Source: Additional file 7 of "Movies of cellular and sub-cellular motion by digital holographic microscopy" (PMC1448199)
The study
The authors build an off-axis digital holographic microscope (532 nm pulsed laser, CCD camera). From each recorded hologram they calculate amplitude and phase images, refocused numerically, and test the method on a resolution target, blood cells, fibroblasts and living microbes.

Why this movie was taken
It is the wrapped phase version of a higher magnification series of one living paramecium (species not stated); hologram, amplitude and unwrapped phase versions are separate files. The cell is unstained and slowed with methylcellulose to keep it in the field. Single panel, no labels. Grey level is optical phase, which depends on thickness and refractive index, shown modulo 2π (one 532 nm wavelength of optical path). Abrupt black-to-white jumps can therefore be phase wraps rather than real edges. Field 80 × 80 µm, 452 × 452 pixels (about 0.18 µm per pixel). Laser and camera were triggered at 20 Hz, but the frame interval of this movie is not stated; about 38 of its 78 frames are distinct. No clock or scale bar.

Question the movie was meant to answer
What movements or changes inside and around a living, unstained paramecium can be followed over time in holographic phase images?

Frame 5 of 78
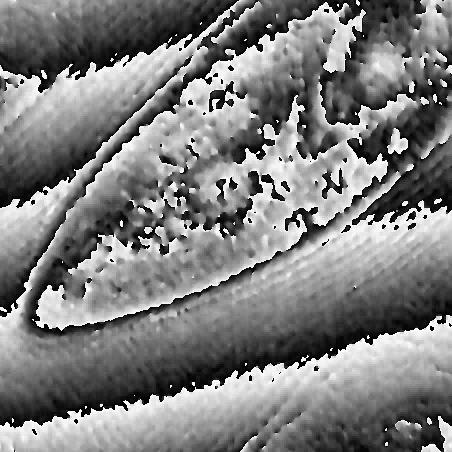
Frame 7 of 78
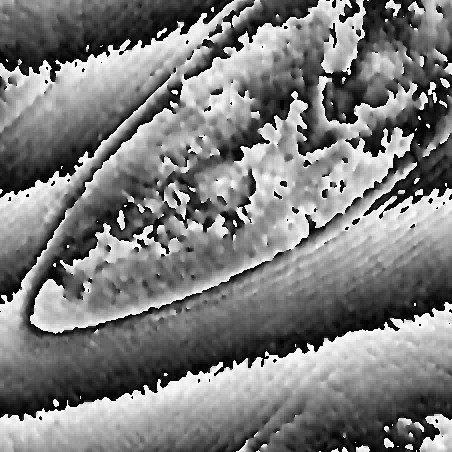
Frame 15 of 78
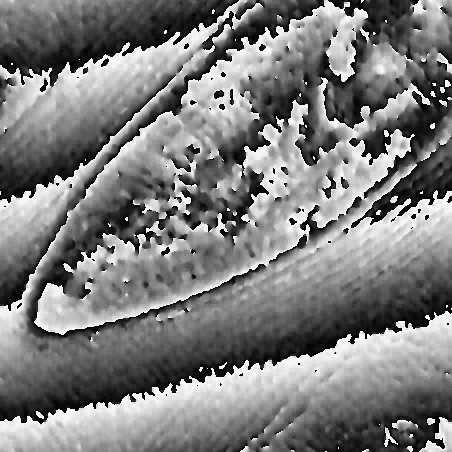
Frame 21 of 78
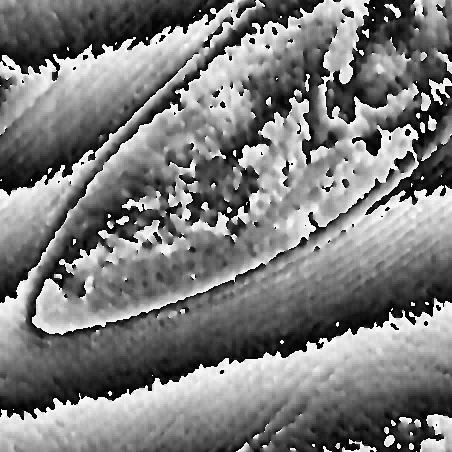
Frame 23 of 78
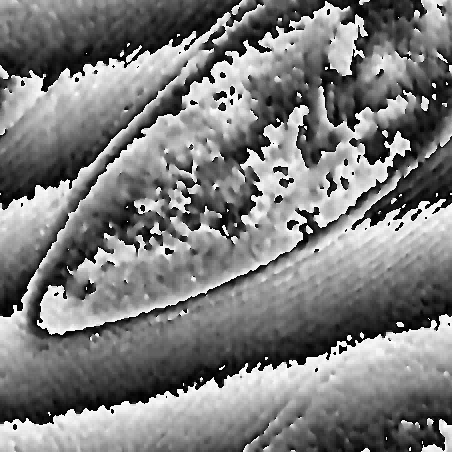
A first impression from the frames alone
A rounded watery body collapses in place and disappears without label. Seen: a body 9-10 µm across with lower optical path than its surroundings holds its size until about frame 7. It shrinks to a remnant under 4 µm by frame 15 and is gone by about frame 19, only some six distinct images later. Medium wrap shifts do not account for it, and no other part of the cell changes comparably. Known: Paramecium contractile vacuoles collapse in place when they discharge. Inference: this is one discharge of a contractile vacuole. The background does not mention such an event. The pore, radial canals and refilling are not seen. If images came at 20 Hz, the collapse took roughly 0.3 s and under 2 s were recorded in all, so the lack of refilling would be unremarkable.

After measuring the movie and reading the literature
Paramecium's water-pumping vacuole collapses once in view
In one unstained paramecium, a watery sac about 10 µm across collapses over about eight successive images, an emptying of its contractile vacuole that the authors themselves point out.

Paramecium lives in water more dilute than its cytoplasm and bails itself out with contractile vacuoles, which fill slowly and empty quickly (established knowledge). The first reader suggested that one emptying is visible here. It is, once, in one cell, and the authors say so.

The movie shows wrapped phase, so a black-white jump may be a display effect. I went back to the raw hologram movie. Reconstructed at about 122 µm, the distance that best reproduces the amplitude movie, it gives phase of the same sign as the posted movie. With the medium's slope removed, the whole cell lies several radians to one side of the medium, and the body sits back towards the medium. It has less optical path than the cytoplasm around it, as a bag of water should.

Compared with images taken after the event, the region that differs is one disc. Its diameter in frames 1 to 19 (odd) is 10.6, 10.6, 9.8, 9.1, 7.2, 6.0, 3.4, 2.9, 1.0 and 0 µm. Nine analysis settings give the same shape. Shrinkage begins by frame 5, slightly before the reader's frame 7. The zero is relative to later images: a static low-path zone remains, about 1.1-2.4 rad in my reconstruction and about 1.8-2.5 in the unwrapped movie, down from 4.9. It may be cell shape or a small remnant.

The alternatives do poorly. The next largest patch is 7.8 µm² against 78.7 µm². Later images show no displaced copy, only patches up to 17 µm² that grow slowly to the left. The loss appears at every plane from -24 to +24 µm; beyond that the test is blind. Image 11 does keep a higher phase at -24 to -18 µm, though below the early value.

Not shown: a membrane marker, pore, radial canals, expelled fluid, refilling or real time. That the content is water and leaves through a pore is inferred. The unwrapped movie is the same cell, and the other paramecium movies cannot test it, so there is no replicate.

The source paper states: 'A notable phenomenon in the phase movie is the shrinking of the contractile vacuole as it pumps out water'. It gives no measurement. Rapid systole is described in other ciliates, for example about 0.8-1 s in Vorticella. The finding is real and reasonably explained, but already in the source paper; only the diameter curve is added here.

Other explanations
1. Phase-wrap or background shift: about 1%. Against: the change survives background and offset removal, sits in one disc, and is present in the raw holograms and in S8.

2. Focus change or movement in depth: about 1-2%. Against: the loss is present at every plane from -24 to +24 µm. For: larger depths could not be tested, and image 11 keeps a higher phase at -24 to -18 µm.

3. Sideways displacement: about 1%. Against: centre stays within about 1 µm while most of the area is lost; no comparable new patch. Late patches reach 17 µm² in images 34-38, growing slowly with decorrelation.

4. Food vacuole emptying or fusing: about 2%. For: no marker; pore not seen. Against: a clear, watery body collapsing in a few images fits a contractile vacuole better (established knowledge), and the authors so identify it.

5. Artefact of the posted phase movie: under 1%. Against: my reconstruction from holograms reproduces it.

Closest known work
PMC1448199 (source, opened): nearest; same movie, same event, same explanation. What is left is only the diameter curve and the sign check.

PMC13731103 (Vorticella microstoma, passages read): slow diastole, rapid systole, expulsion; systoles of about 0.8-1 s by kymograph. Same kind of event; differs in species, imaging and discharge into the cytopharynx.

PMC13332306 (P. multimicronucleatum aquaporin, passages read): water channel at the contractile vacuole complex; no collapse kinetics in those passages.

PMC13059789 (P. calkinsi, passages read): contractile vacuoles enlarge after gene knockdown; no single discharge in those passages.

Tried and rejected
Hologram match over -40 to +40 µm found no focus; a wider range gave about 122 µm. Reading the sign from S8 colours was rejected because of the raw tilt. Absolute disc-ring phase wraps near pi, so differences were used for size; its residual contrast is reported. Refocusing beyond ±24 µm was rejected as a test because it no longer detects the early body well. Refilling search: largest late patch near the site 5.8 µm², off-centre. S6 amplitude does not show the vacuole clearly. S1 bright spots were not used.

